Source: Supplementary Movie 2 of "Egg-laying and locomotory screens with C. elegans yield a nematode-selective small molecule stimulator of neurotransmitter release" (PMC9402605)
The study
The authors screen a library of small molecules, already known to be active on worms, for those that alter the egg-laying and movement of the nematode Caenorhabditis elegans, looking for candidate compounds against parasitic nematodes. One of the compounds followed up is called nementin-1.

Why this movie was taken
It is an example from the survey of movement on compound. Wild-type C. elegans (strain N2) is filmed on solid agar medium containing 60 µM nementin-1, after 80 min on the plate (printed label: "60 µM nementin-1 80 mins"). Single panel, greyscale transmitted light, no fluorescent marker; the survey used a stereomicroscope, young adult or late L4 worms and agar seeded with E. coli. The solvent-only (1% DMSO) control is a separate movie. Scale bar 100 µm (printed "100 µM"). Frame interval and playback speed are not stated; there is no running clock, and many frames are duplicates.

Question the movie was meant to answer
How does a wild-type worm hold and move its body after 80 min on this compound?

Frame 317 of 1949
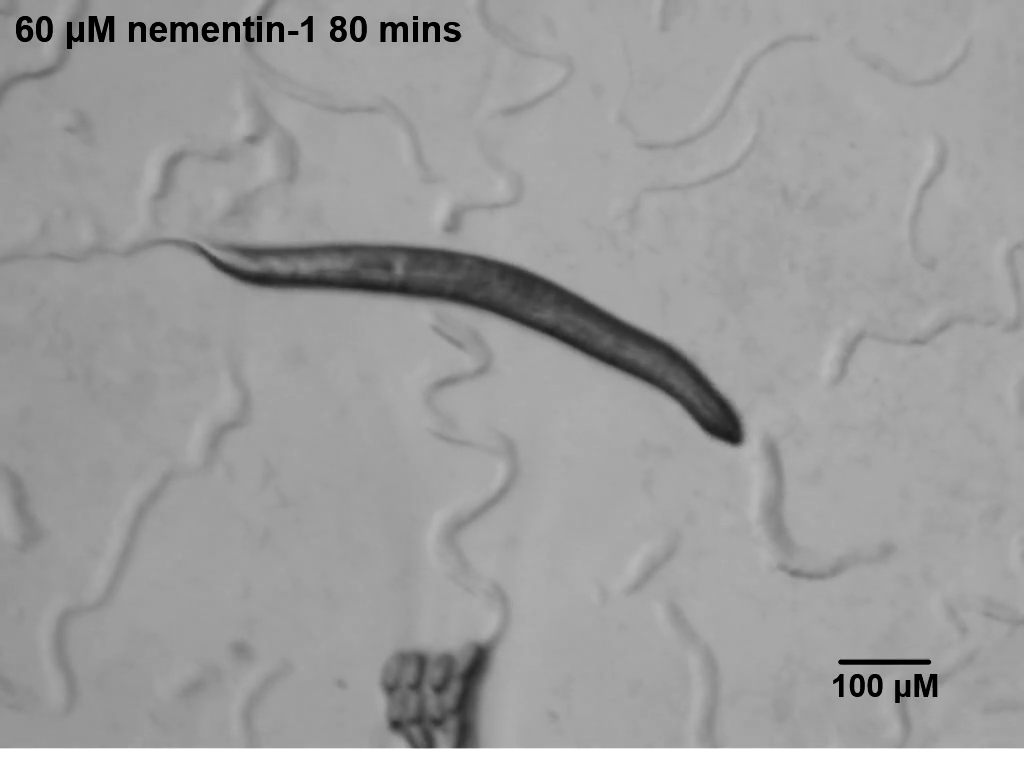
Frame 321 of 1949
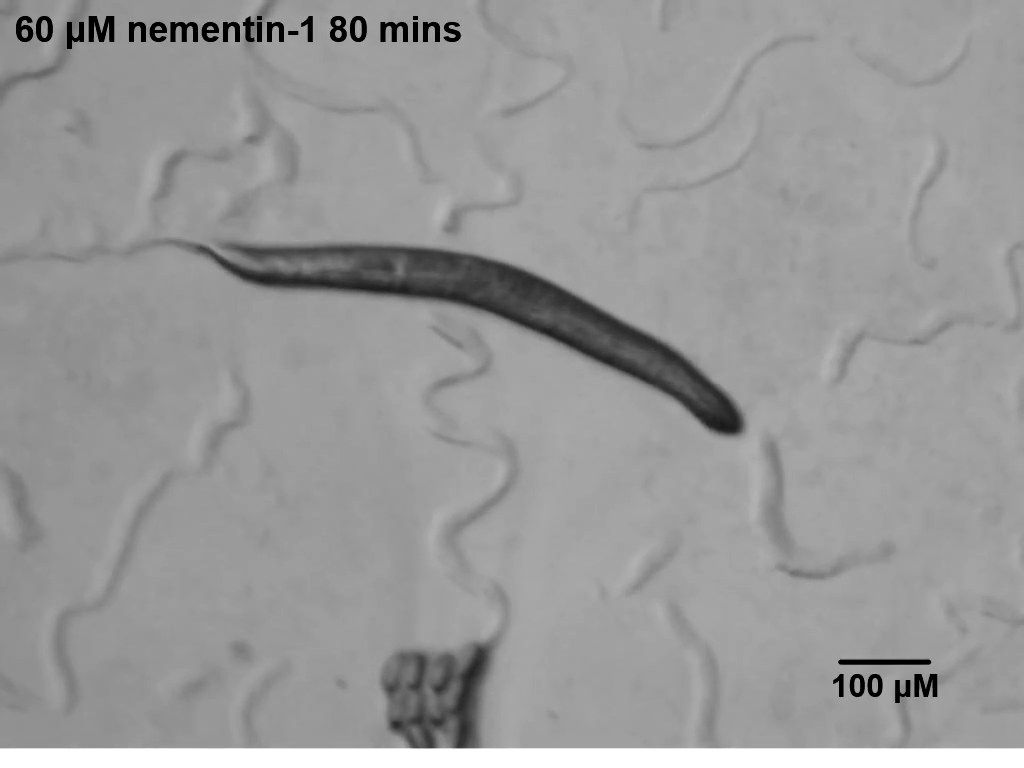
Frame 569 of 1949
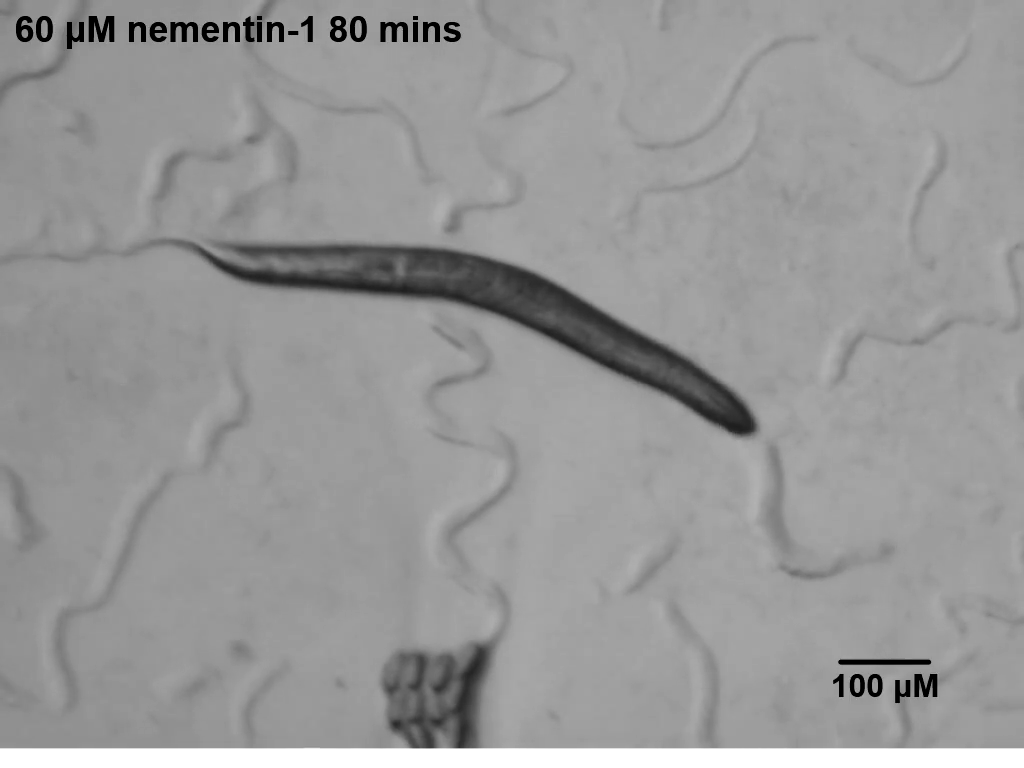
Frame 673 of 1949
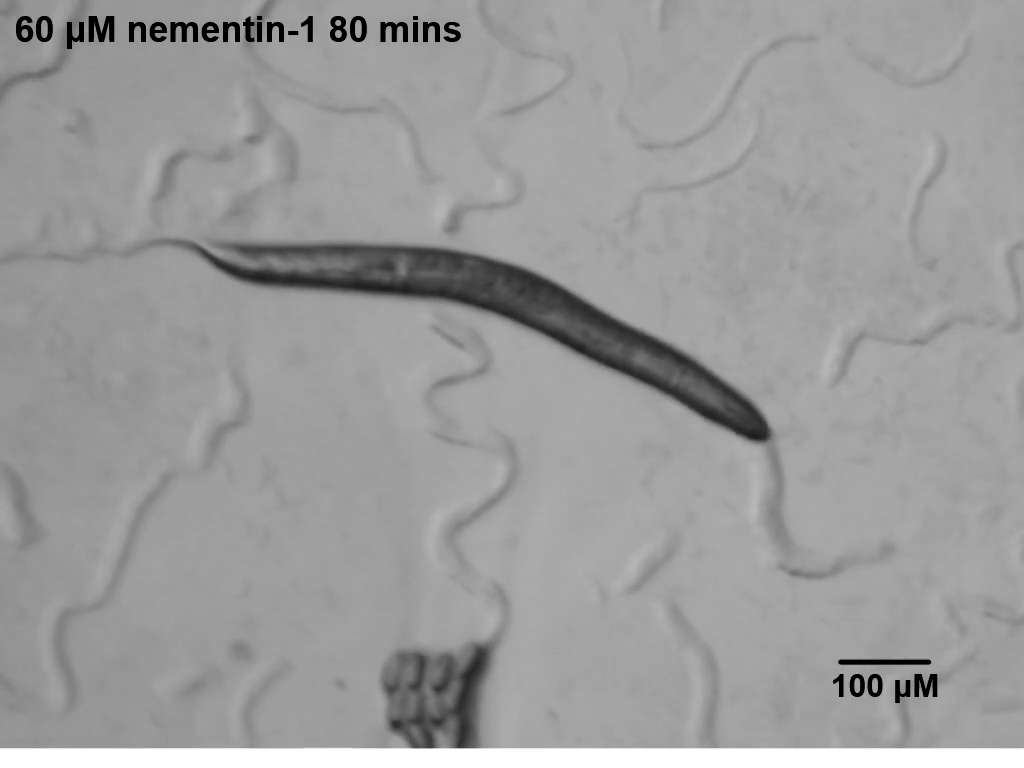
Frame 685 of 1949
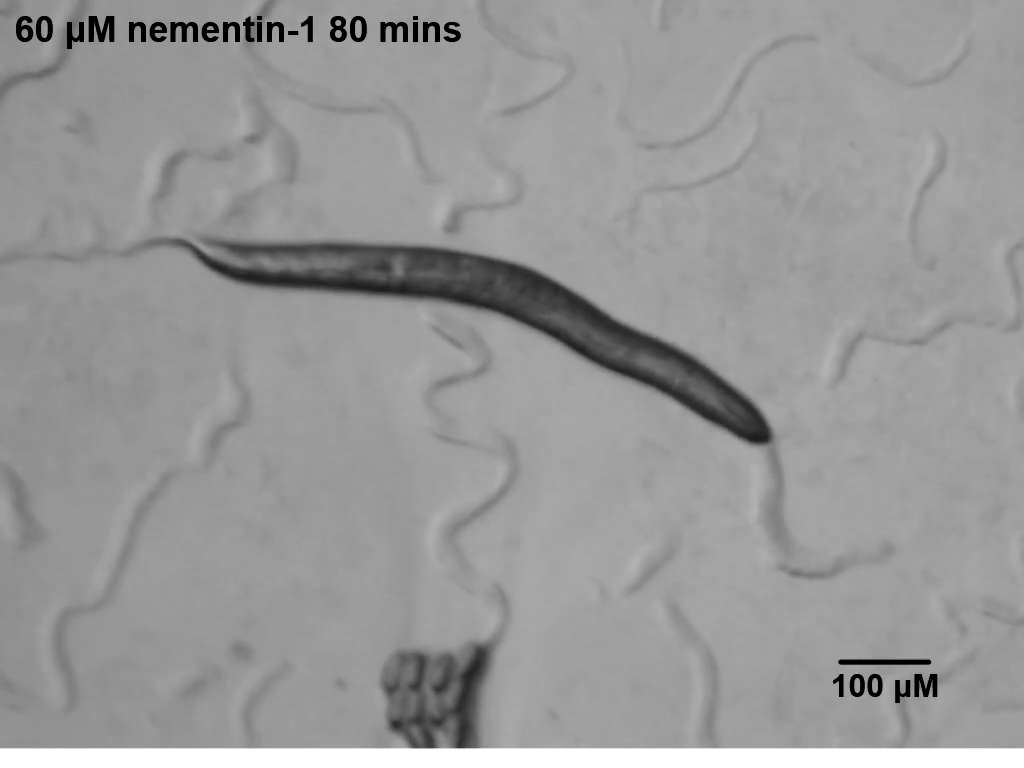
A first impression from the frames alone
The nose repeatedly stalls at nearly the same forward limit while the body behind it advances. Seen in frames: in 112, 390, 446, 501, 613-685, 891, 1169-1373, 1559, 1615, 1837 and 1893 the nose reaches almost the same forward line, at several sideways positions, although the rear and the landmark are in different places. Only the last frame clearly passes it, by roughly 10-20 µm. Forward shifts of the rear therefore often shorten the front. Inference: some of the apparent co-contraction could be passive compression of a worm pushing against agar or surface-film resistance. Established: nose touch normally triggers backing, so repeated contact could also start the small backward slips. The notes did not consider this.

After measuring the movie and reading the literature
Convulsing worm's nose is not blocked ahead
In one worm convulsing on nementin-1, the nose often comes back to about the same place, but it also passes that place, and the front of the body is on average slightly longer when the nose is there, so being squashed against an obstacle does not explain its shortening.

What cannot be tested here comes first: there are no force or muscle recordings, no treated worm on smooth agar or in liquid, and no nose-touch mutant. This is one worm with unknown frame interval.

The first reader proposed that this nementin-treated worm repeatedly meets a forward limit at its nose, that its front is passively squashed as the rear advances, and that nose touch may start backward slips. I tracked the worm in all 488 decoded frames with internal landmarks.

The line is partly there. At 17 listed frames the nose lies within about 15 px in image x. Along the head's own heading they spread over 32 px, and the overall distribution has no pile-up. The nose is beyond x=777 in 23 frames, in three episodes, two of them well before the end. Against nulls that shift reach relative to body position, clustering is unusual for one body reference and ordinary for the other.

Compression fails its prediction. The head segment is longer, not shorter, with the nose at the line, at every threshold tried and after allowing for head bending. The whole front is also longer, significantly at three of five thresholds. In 10 of 12 shortening episodes the nose is drawn back, and six episodes starting near the line shorten as much as six starting far behind it. The segments that shorten with band advance are in the trunk. Against this reading, episode 1705-1881 shortens with no net axial nose movement while the band advances; it starts well behind the line but its last part is at the line. Nose position and length are also coupled by geometry.

Slips triggered by nose touch are not excluded. Six of seven mid-body slips start at the line, but keeping the coupling of body and nose gives p=0.069, and none of 18 variants falls below 0.05. Five of ten line visits have no slip.

In the control movie one worm's nose travels steadily across a tracked plate. In the other nementin clip the worm also stays put with no groove seen at the nose, though tracking there is rough.

The paper scores this compound as a shrinker (Fig. 2) and describes hyperactive nose movement and spastic convulsions. In acr-2 mutants, spontaneous shrinking is what convulsion means. I conclude that a barrier is not needed and not supported; that muscle causes the shortening is inferred. Nothing new remains.

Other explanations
1) Passive compression at a barrier: about 6%. For: clustering in x (one of two nulls), the pinned episode 1705-1881. Against: 23 frames beyond the line, equal shortening near and far (6 and 6 episodes), longer head at the line.
2) Nose touch starts backward slips: about 8%. For: 6 of 7 mid-body slips start at x>=768 (35% of time there); against a simple shift null p=0.000. Against: with body-nose coupling kept, 3.84 expected, p=0.069, and over 18 combinations of landmark, prominence and line position p is 0.054-0.80, never below 0.05. Of 10 merged line visits, 5 contain or precede a slip and 5 do not. Too few events; untested causally.
3) Distributed friction under a sliding rear: possible contributor; no force data; not separated from the main account.
4) Selection of frames near forward peaks judged along image x: explains part of the apparent line and is compatible with the main account.

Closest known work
PMC2787625 (passages read), nearest: acr-2(gf) worms spontaneously shrink, called a convulsion. Same: spontaneous shortening. Differs: mutant, not drug. PMC3642046 (passages read): defines a convulsion as a visible shortening in body length. PMC2729924 and PMC3145979 (search listings only): nose touch and reversal, relevant to rival 2. One search on shortening against obstacles found nothing relevant. Nothing is left as new beyond a frame-by-frame description of one worm.

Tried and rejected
Stage drift (below 0.5 px) and agar motion (no link to the nose; weak test without positive case). Forward limit along seven headings: tight only along image x. Circular-shift nulls for clustering, compression and slips, with varied thresholds. Head-bend adjustment of front length. Whole-body length not used: tail-tip detection jumps. Feature 105 not used: poor tracking (minimum correlation 0.16). Raw near/far comparison of nose movement (nose stalls or retreats near the line, advances far from it) not used as evidence for a wall, since selecting extreme nose positions produces it by regression to the mean; it was not given its own null. Movie 1 length has a segmentation jump near frames 1040-1070.

